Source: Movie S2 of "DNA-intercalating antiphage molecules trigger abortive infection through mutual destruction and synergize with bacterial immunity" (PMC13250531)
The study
The authors examine how daunorubicin, a small molecule that intercalates into DNA, affects bacteriophage infection of Escherichia coli, using a collection of diverse phages, and what becomes of the bacteria.

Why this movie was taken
It follows single cells of E. coli K-12 MG1655 ΔRM (lacking its native restriction-modification systems and some other phage defences) in a shallow microfluidic chamber, about 1 µm high. LB medium with 2.5 µM daunorubicin flows in at 200 nl/min, continuously carrying phage Bas33 (a Tequintavirus, related to T5) at 10^9 PFU/mL. A companion movie shows infection without the drug. Single panel: phase contrast (cells dark) overlaid with red fluorescence. Red is propidium iodide, which stains cells whose membrane has become permeable; daunorubicin is itself fluorescent and may contribute. The printed clock runs from 2 to 218 min. The methods state 5 min intervals, but the file seems to hold more distinct frames than that, so the true interval is unsure. Scale bar 10 µm.

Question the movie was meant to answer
What happens to the growth, shape and membrane integrity of individual cells over time when phage is supplied in the presence of daunorubicin?

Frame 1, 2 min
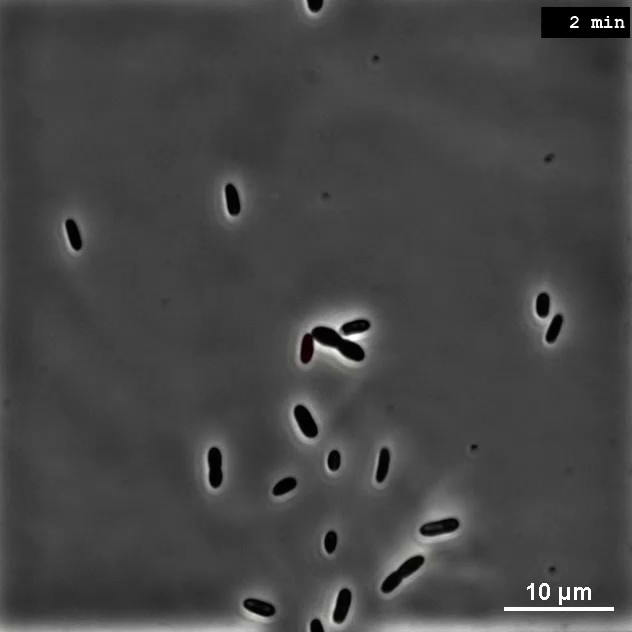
These E. coli are growing rods confined in a chamber about as high as they are wide, so they lengthen and divide in one plane while LB, daunorubicin and Bas33 flow past. T5-like phages generally bind an outer-membrane transporter and inject their DNA in two steps. Early proteins from the first segment destroy the host chromosome, then the rest enters, replicates and is packaged, and phage lysis proteins burst the cell, typically within about an hour. This strain lacks its restriction systems, so little should cut incoming DNA. Daunorubicin, by intercalating, could hinder phage DNA entry, expression or replication, but it could also damage the host chromosome and block division. The movie asks whether cells lyse, keep dividing, or survive the phage only to stop growing or die.

At 2 min the population looks largely intact: most cells are dense, phase-dark rods about 2–4 µm long that exclude propidium iodide. Several are constricted at midcell, including a wide pair of about 5 µm in the central cluster, so division was under way before any treatment effect could show. One neighbour of that pair is already faintly fluorescent, probably a cell whose membrane was compromised beforehand, although daunorubicin uptake could contribute. A few cells have paler interiors but keep their outline. No infection is evident yet.

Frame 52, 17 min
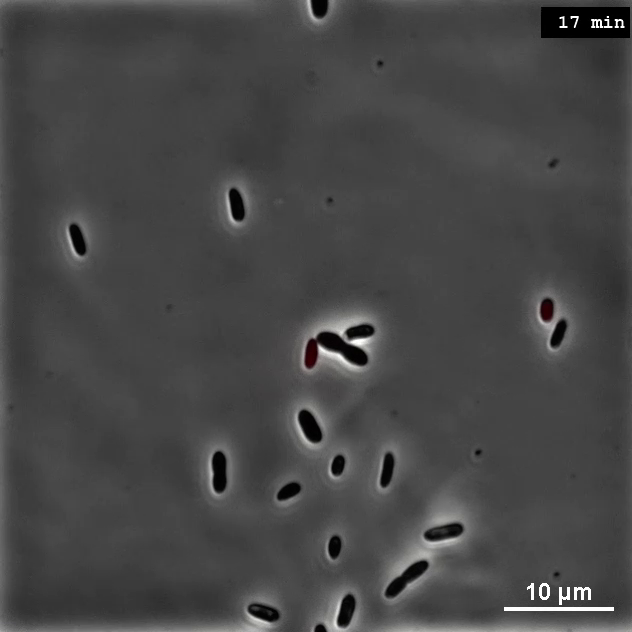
The E. coli are barely growing, and a second cell has lost its permeability barrier. MG1655 growing fast in LB can double in about 20–25 min, yet over 15 min these rods lengthen only slightly at most, and the constricted pairs, including the wide central one, have not separated. They could still be in lag, or daunorubicin, early phage takeover or both could be holding back growth; without the drug-free movie these cannot be told apart.

The shorter cell of the isolated right-hand pair excluded propidium iodide at 7 min but is stained by 13 min, while its neighbour stays dark. It keeps its rod outline and dense contents, so its envelope leaks without bursting. This is early for T5-like lysis, so damage from phage adsorption or DNA entry, or prior weakness, seems likelier; daunorubicin fluorescence may add signal. The central cell stained from the start brightens further, consistent with more dye binding its nucleic acids. No cell has lysed.

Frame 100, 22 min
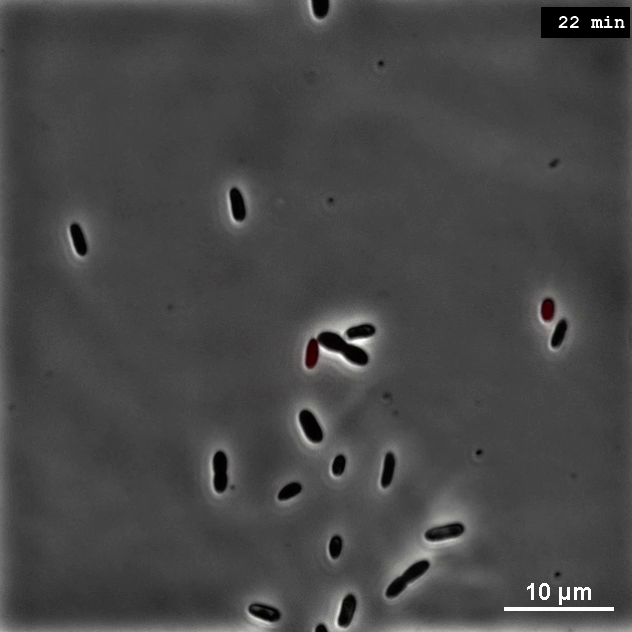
The E. coli are still intact but essentially not growing. A rod doubling every 25 min should lengthen by about 15% in 5 min, roughly 0.4 µm for a 3 µm cell, and no such gain is visible. The constricted cells, including the wide central pair, still have not separated, so septation has stalled along with elongation.

Such a uniform halt suggests a cause shared by all cells, such as lag or daunorubicin acting on their DNA. Phage cannot be excluded, because at 10^9 PFU/mL most cells could already have been hit, and T5-like phages destroy the host chromosome early. E. coli generally pumps out drugs of this kind, so 2.5 µM alone may be a weak inhibitor.

No further cell has become permeable to propidium iodide. The two stained cells keep their rod outlines, and the right-hand one is slightly brighter, consistent with dye still entering and binding nucleic acid. Nothing has lysed, which at 22 min does not yet argue against productive infection.

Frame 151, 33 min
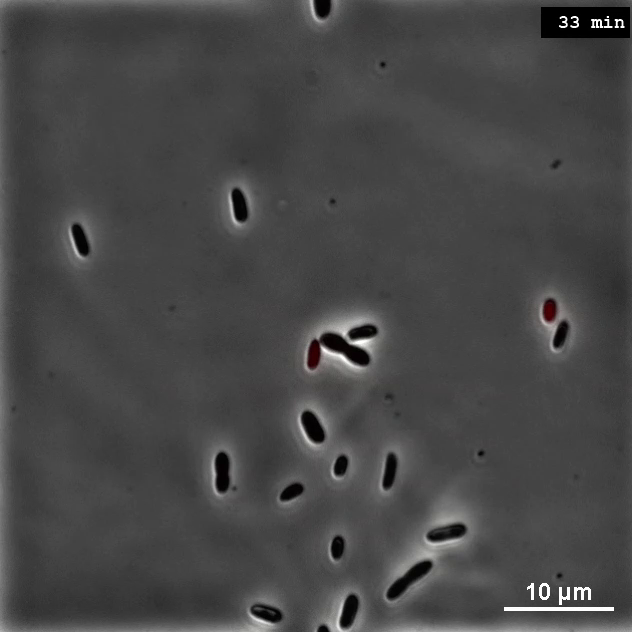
The E. coli remain nearly arrested. Over 11 min a rod doubling every 25 min would lengthen by about a third, yet most keep the same length and the wide central pair is still joined. The exception is the constricted cell at the lower right, which appears about 5% longer, with a shallower waist. If real, it is still making some envelope without completing its septum, so the halt I called uniform is not quite complete. Daunorubicin damage to DNA could delay division through the SOS inhibitor SulA, but slow recovery from lag or early infection would fit too: phage T5 itself encodes a protein, Hdi, that dissolves host FtsZ rings within about 10 min of infection (PMC10714956), though whether Bas33 does so here is unknown.

No additional cell is clearly permeable to propidium iodide; the wide pair carries only a trace of signal. The stained cell of the right-hand pair brightens further while keeping its rod shape, so dye is probably still reaching its nucleic acids through a leaky but unburst envelope. T5-like lysis often takes around 40 min or more, so the absence of bursting does not yet show that the drug blocks infection.

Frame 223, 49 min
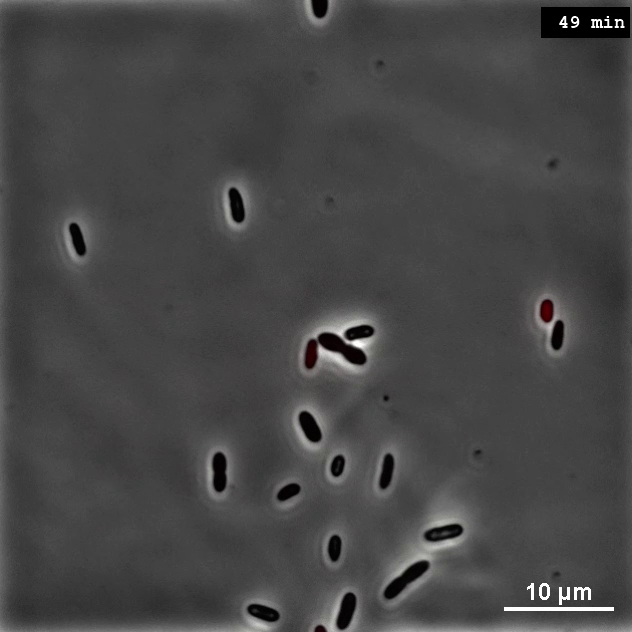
The E. coli envelope is failing in one more cell, still without lysis. The cell cut off by the bottom edge, unstained at 38 min, is clearly permeable to propidium iodide by 44 min and stains further by 49 min. The wide central pair keeps the trace of signal it had at 33 min and gains only slightly by 49 min. Both halves carry it equally, consistent with a shared cytoplasm behind an unfinished septum, but at this level daunorubicin uptake would look the same as slow leakage. Neither cell empties, unlike abrupt phage lysis; phage entry damage, a stalled infection or drug injury could each be responsible.

Most cells still do not grow and no constricted cell separates. The short bottom-centre rod is the likely exception, lengthening by roughly a tenth, from 2.1 to about 2.3 µm, and the upper-centre rod gains about 3%; a focus shift at 44 min makes both uncertain. The lower-right cell has not lengthened further. Several interiors look paler, which the focus shift could also explain. The 49 min now elapsed is long enough for T5-like lysis to begin, so its absence hints at blocked or delayed infection, though late adsorption remains possible.

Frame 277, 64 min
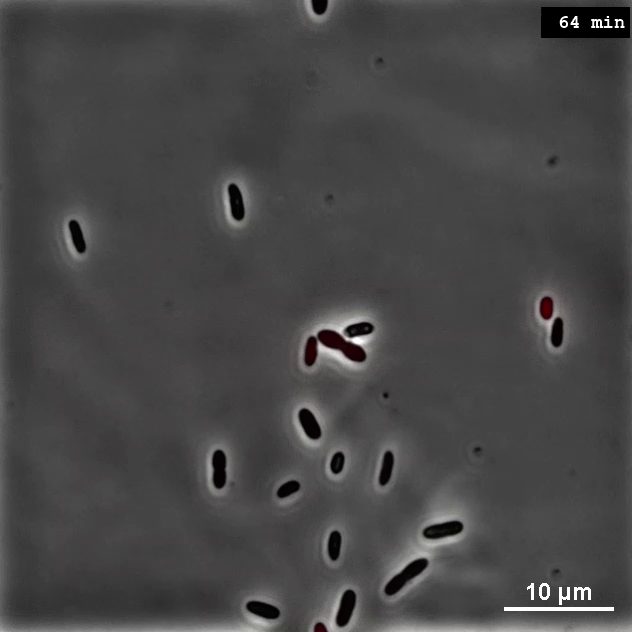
The wide central pair is now clearly losing its permeability barrier, without bursting. Its propidium iodide signal roughly quadruples from 49 to 64 min and is similar in both halves, supporting a shared cytoplasm filling with dye, although daunorubicin may add signal. The stained cell of the right-hand pair has levelled off, probably near saturation, whereas the stained cell beside the wide pair is slowly dimming, so it may be losing stainable nucleic acid; bleaching is possible. No new cell is clearly stained, leaving about four of 19 permeable, all still dense and rod-shaped.

Arrest is not universal. The bottom-centre rod lengthens from about 2.35 to 2.65 µm, a doubling time near 85 min, and the upper-centre rod gains about 5%, while most others keep their length and constricted cells stay joined. Slow growth under daunorubicin is therefore possible in some cells. With no lysis at 64 min, a block to productive infection becomes more likely, but the frames cannot show whether phage DNA entered and shut the other cells down or the drug alone stopped them. The paler interiors I noted at 49 min have partly darkened again, which favours focus over content loss.

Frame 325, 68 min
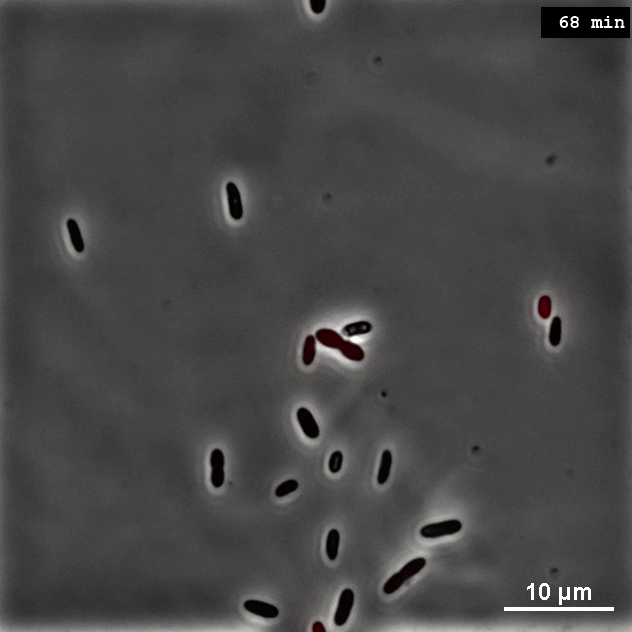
The constricted *E. coli* cell at the lower right has now become permeable. It excluded propidium iodide at 64 min but is faintly stained along its whole length at 68 min. Dye in both halves suggests their cytoplasms are still joined, as in the wide central pair. It stays dense but has shortened slightly, from about 4.8 to 4.7 µm, and a faint grey smudge appears beside its waist, so some material may be escaping at the unfinished septum while the rest of the wall holds, unlike complete phage lysis. Daunorubicin may add to the weak signal.

About five of 19 cells are now permeable, with onsets spread over more than an hour. The drug reaches all cells at much the same time, so this staggering could reflect chance differences in phage adsorption, though uneven drug uptake or efflux would fit too. Two of the stained cells are constricted, but the constricted cell at the left remains unstained, so a stalled septum does not by itself predict leakage. The bottom-centre rod gains a further 3–4% and stays dark; most others show no measurable growth, none separates and none lyses.

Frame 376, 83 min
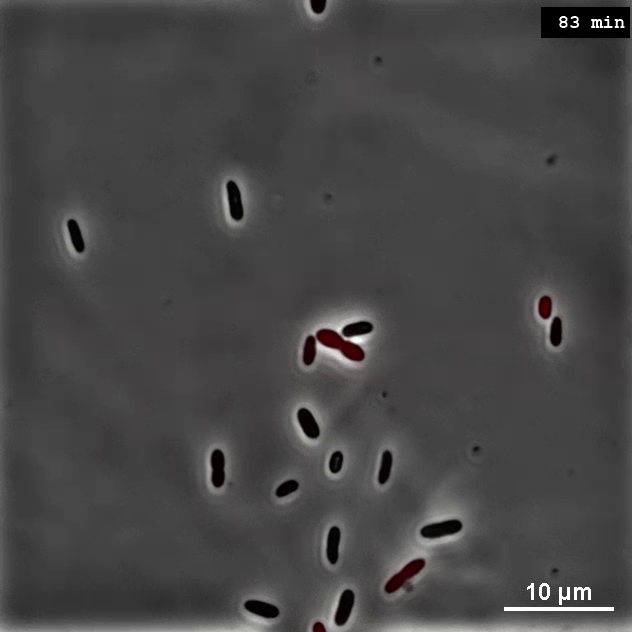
One *E. coli* cell is growing faster while another starts to spill its contents. The unstained bottom-centre rod lengthens from about 2.8 to 3.4 µm between 68 and 83 min, and a slight waist appears. Its doubling time, near 50 min, is shorter than the 85 min of 49–64 min but still slow for LB. The upper-centre rod gains about 6–7%. Because T5-like phages normally destroy the host chromosome early, the fast-growing cell probably either escaped infection or halted it before that step.

The lower-right constricted cell extrudes a grey blob from one side of its waist by 73–78 min, and the blob stays attached at 83 min. The cell shortens from about 4.7 to 4.5 µm and its propidium iodide signal rises about fivefold, yet both halves stay dense. This looks like a local tear or bulge at the unfinished septum that released little, rather than the complete emptying of phage lysis; phage lysis enzymes or drug-stalled wall synthesis could each weaken that site.

The left constricted cell, the oval cell, the second right-hand cell and the cell at the top edge become faintly stained, so all three clearly constricted cells now carry signal. A link between stalled division and leakage is more plausible than I suggested at 68 min, though the sample is tiny. No cell has burst outright.

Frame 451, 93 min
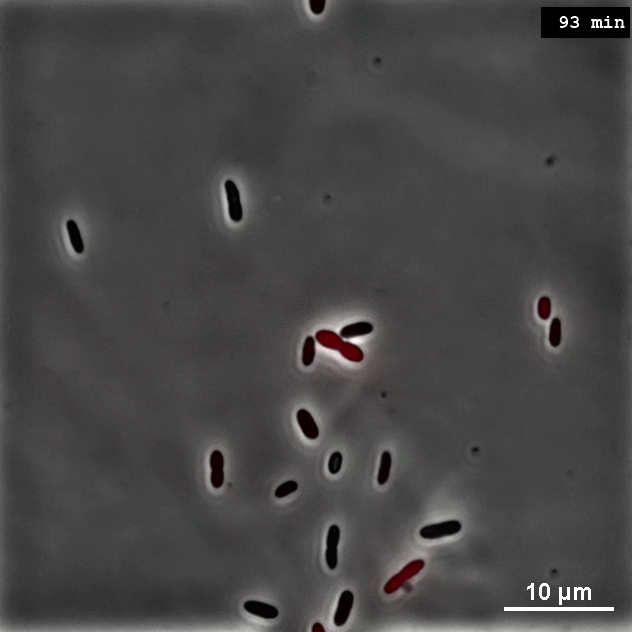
The E. coli population is splitting into cells that grow and cells whose envelope barrier fades. The bottom-centre rod extends from about 3.5 to 4.1 µm and its waist deepens at midcell. It is therefore elongating with a doubling time near 40–45 min, faster than I estimated before, and has begun to constrict, so daunorubicin does not prevent division from starting here. The upper-centre rod lengthens only about 5% but also gains a slight waist. Sustained growth makes an established T5-like infection unlikely in the bottom-centre rod.

Both growing rods stay unstained, whereas several non-growing cells acquire a weak signal, including the oval cell below the central cluster and the second cell of the right-hand pair. This could be slow propidium iodide entry, or daunorubicin accumulating as energy-dependent efflux fails. Not every dark cell is growing, however. The wide pair and lower-right constricted cell still brighten while staying dense, and nothing has lysed by 93 min, strengthening the case for blocked productive infection.

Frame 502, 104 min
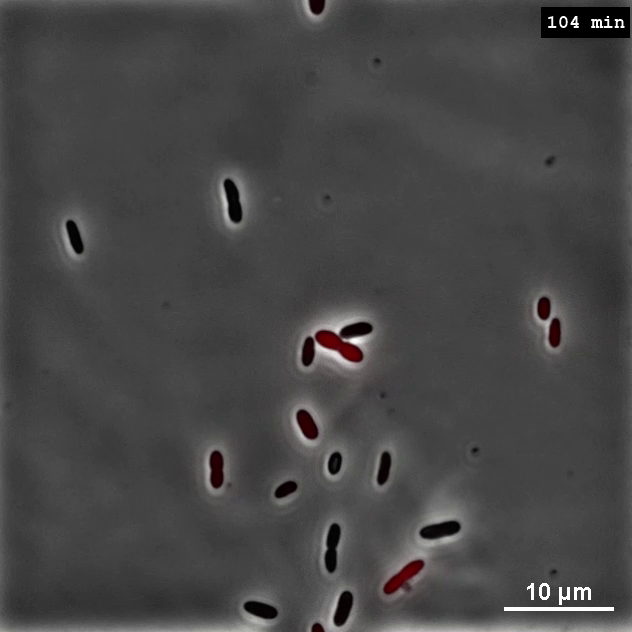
Two *E. coli* cells keep growing and constricting while the barrier of their non-growing neighbours fails further. The bottom-centre rod lengthens from about 4.1 to 4.5 µm, and its waist narrows sharply until the halves tilt against each other. It is close to separating, so the division machinery still works in this cell, although elongation is slower than the 40–45 min doubling I gave at 93 min. The upper-centre rod gains roughly 5% and its waist deepens. Both still exclude dye.

The oval cell below the central cluster and the second cell of the right-hand pair go from weakly to clearly stained, and the left constricted cell brightens. About eight of 19 are now permeable, which makes progressive leakage likelier than efflux failure alone. The first-stained right-hand cell dims, possibly because its nucleic acids are being degraded or lost, though bleaching is possible. All stay dense and none has lysed, so whatever is killing these cells does not resemble normal T5-like bursting.

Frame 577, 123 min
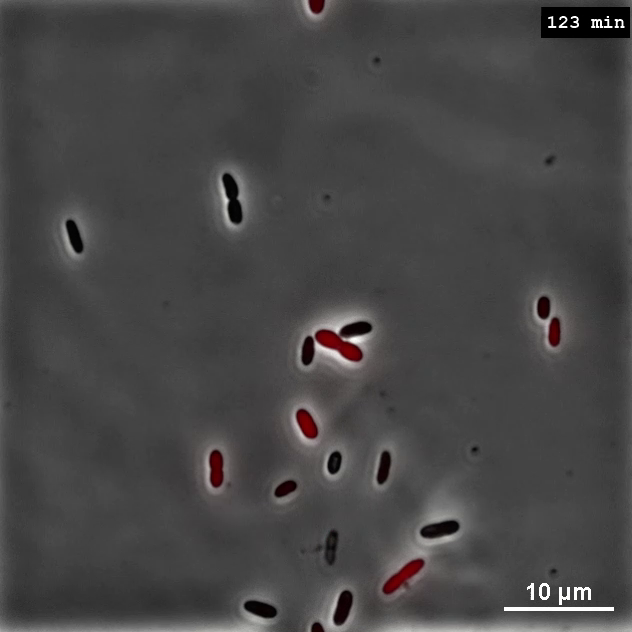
The bottom-centre *E. coli*, the fastest grower, has lysed, the first complete burst in this movie. It was dense and nearly divided at 113 min, having gained little length since 104 min, but by 118 min it is a pale ghost, shortened from about 4.5 to 3.4 µm and to 3.2 µm at 123 min, with debris beside its midcell. Both halves emptied together, so they were probably still connected, and the wall may have torn at the unfinished septum, the site where the lower-right constricted cell also let material out. The ghost holds little stain, probably because its DNA was released or degraded.

This abrupt emptying resembles phage lysis, so I was too quick to treat growth as evidence against infection: a late or stalled infection may have proceeded despite daunorubicin, and the pause in elongation would fit a takeover or wall synthesis confined to the septum. Septal wall failure or lysis from without remains possible, since released virions cannot be seen.

The upper-centre rod lengthens another 15% and is now deeply constricted but intact. The oval cell, left constricted cell, lower right-hand cell and the cell at the top edge take up more propidium iodide while staying dense, so slow leakage and sudden bursting look like separate fates.

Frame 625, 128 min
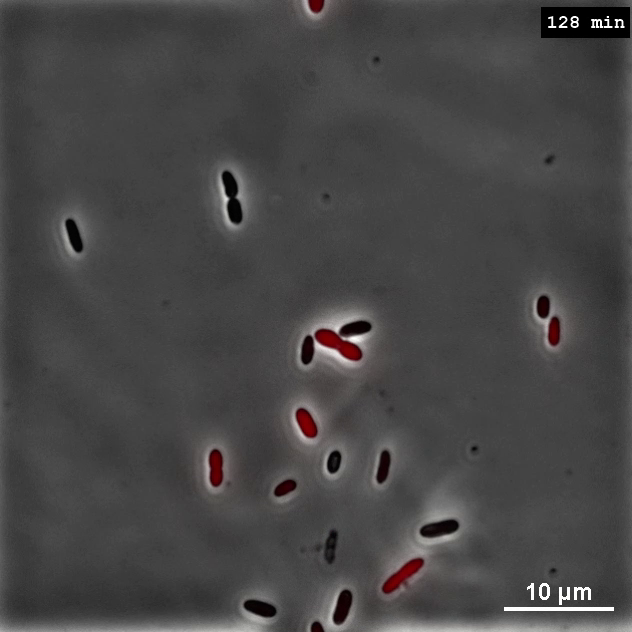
The upper-centre *E. coli* is close to completing division. Its waist narrows until the two halves barely touch, and total length rises about 4%, from roughly 4.7 to 4.9 µm. The cell therefore seems to be building its septum while still elongating slowly, although whether the cytoplasms are already sealed from each other cannot be seen. It still excludes propidium iodide after more than two hours of phage supply. The bottom-centre cell burst at this same late-constriction stage, so whether these halves survive will help tell septal rupture from delayed phage lysis.

The bottom-centre ghost persists, granular and slightly shorter, at about 3.1 µm. Its outline is probably held by the remaining cell wall and envelope after the soluble cytoplasm escaped. No neighbour has followed it into lysis, so there is no sign yet of a synchronous burst. Strongly stained cells such as the wide pair change little, but the short rod near the ghost and the cell at the top edge each gain about a third more signal in 5 min, and the left constricted cell about a tenth, while staying dense. Slow leakage therefore continues, cell by cell.

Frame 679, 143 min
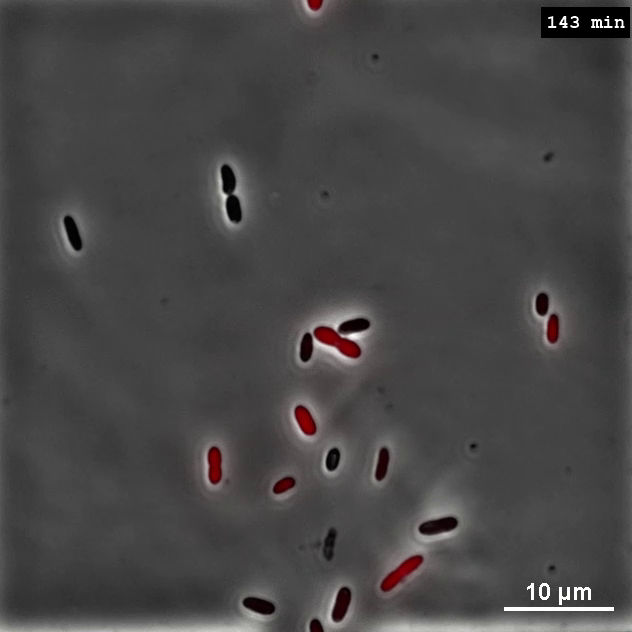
The upper-centre *E. coli* is still growing slowly and has stayed intact at the stage where the bottom-centre cell burst. It lengthens from about 4.9 to 5.3–5.4 µm, a doubling time of roughly two hours, and its two halves now tilt slightly while still touching at the pole-like junction. They may already be sealed daughters that have yet to part, but phase contrast cannot show this. Because both halves exclude propidium iodide and stay dense, late constriction under daunorubicin does not inevitably rupture the septum. That modestly favours phage lysis for the bottom-centre cell, though one survivor proves little.

The non-growing cells continue their slow loss of barrier function. The short rod between the left constricted cell and the ghost about doubles its signal, the cell at the top edge brightens too, and several neighbours gain a fainter signal that could also be accumulating daunorubicin. The isolated left rod stays dark and lengthens by at most about 4%, so a cell can nearly stop growing without leaking. No second cell has lysed, and any virions released by the first burst have caused no visible lysis 25 min later.

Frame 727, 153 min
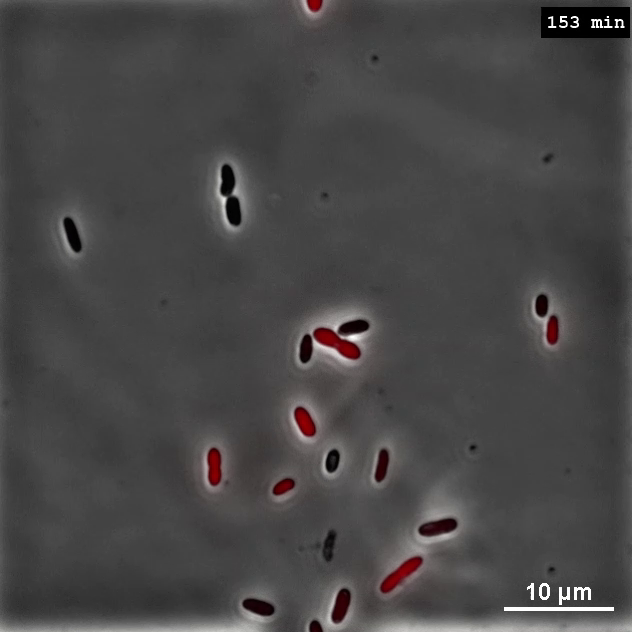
The upper-centre *E. coli* pair keeps growing, from about 5.3 to 5.6–5.7 µm, a doubling time nearer 100–120 min and still slow for LB. The upper half now looks bent, with a slight indentation along its side. It could be starting its own constriction, which would suggest that the halves are already separate daughters, but bending of two touching cells would look similar. Both remain dense and unstained 35 min after the bottom-centre cell burst, so completing division under drug and phage is survivable at least so far.

The non-growing cells continue to leak. The short rod near the ghost, the rod to the right of the pale oval cell and the rods along the bottom edge all gain signal gradually, without changing length or losing density. This fits slow propidium iodide entry, with daunorubicin possibly contributing. The isolated left rod stays dark with no clear growth. No second cell has lysed, so the single burst still has not led to a visible wave of infection.

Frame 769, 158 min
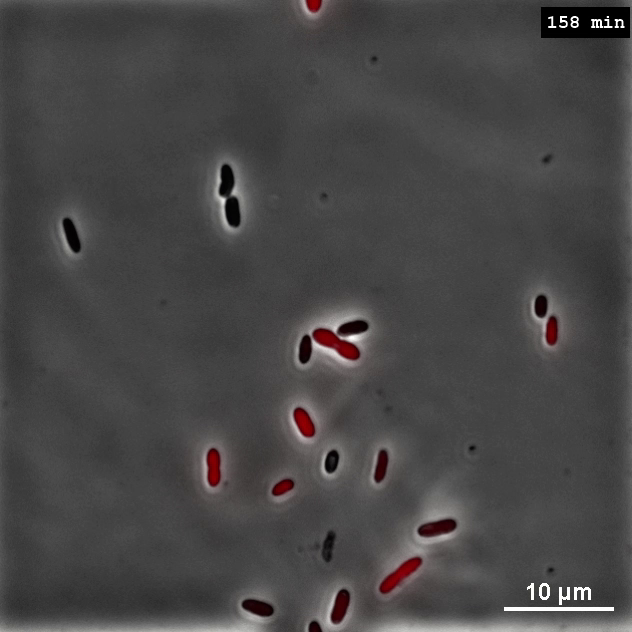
The upper-centre *E. coli* pair is still making envelope. It lengthens by 2–3%, from about 5.6 to 5.8 µm, which is near the measurement limit but in line with its earlier slow growth. The indentation in the upper half persists and is slightly sharper, but it remains on one side and nearer the junction than the middle of that half. A normal division ring would usually pinch both sides at midcell, so I now favour bending or uneven wall growth over the new constriction I suggested at 153 min, although an early, off-centre septum is possible. Both halves stay dense and exclude propidium iodide, so neither shows signs of lysis.

The isolated left rod is unchanged. Strongly stained cells are level, but the unconstricted rod above the lower-right constricted cell gains about a third more signal and the rods along the bottom edge a little, so leakage is still advancing in cells that began late. No other cell has burst 40 min after the first lysis, a time by which T5-like progeny could often complete another cycle without drug. That fits daunorubicin limiting phage spread, although flow may have carried released virions away.

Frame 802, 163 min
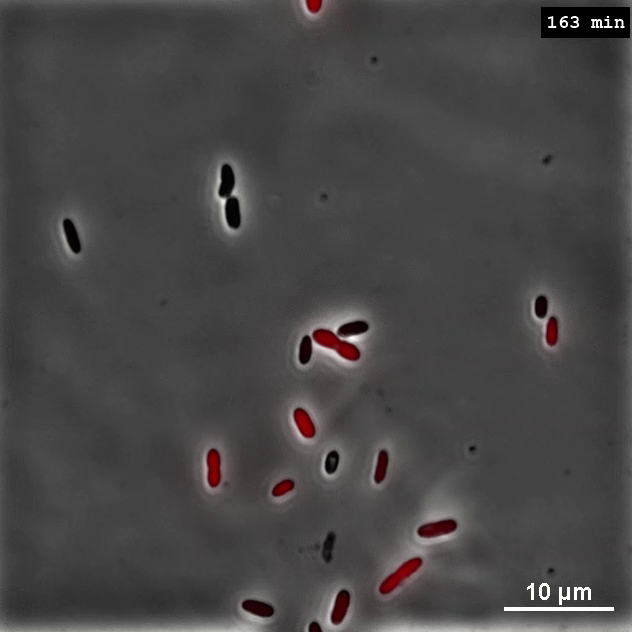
The upper-centre *E. coli* pair keeps growing slowly over these 5 min. Its end-to-end length rises only about 2%, but each half gains 3–5% in length along its own axis, so bending hides part of the growth. The one-sided indentation in the upper half neither deepens nor gains a matching pinch on the other side, which again favours bending or uneven wall growth over a new septum. Both halves remain dense and exclude propidium iodide, so their membranes are still holding.

The isolated left rod stays essentially dark and does not grow. Its barrier requires some upkeep, so it is probably arrested rather than dead, though exclusion of dye alone does not prove viability. Among leaky cells, the unconstricted rod at the lower right brightens most, by nearly half in 5 min, and the upper-right rod of the central cluster and the bottom rods rise modestly, all without losing shape or density. Dye entry can thus speed up after a long slow phase, as if the membrane barrier fails in two stages; accumulating daunorubicin could account for the early weak part. No second cell lyses 45 min after the first burst.

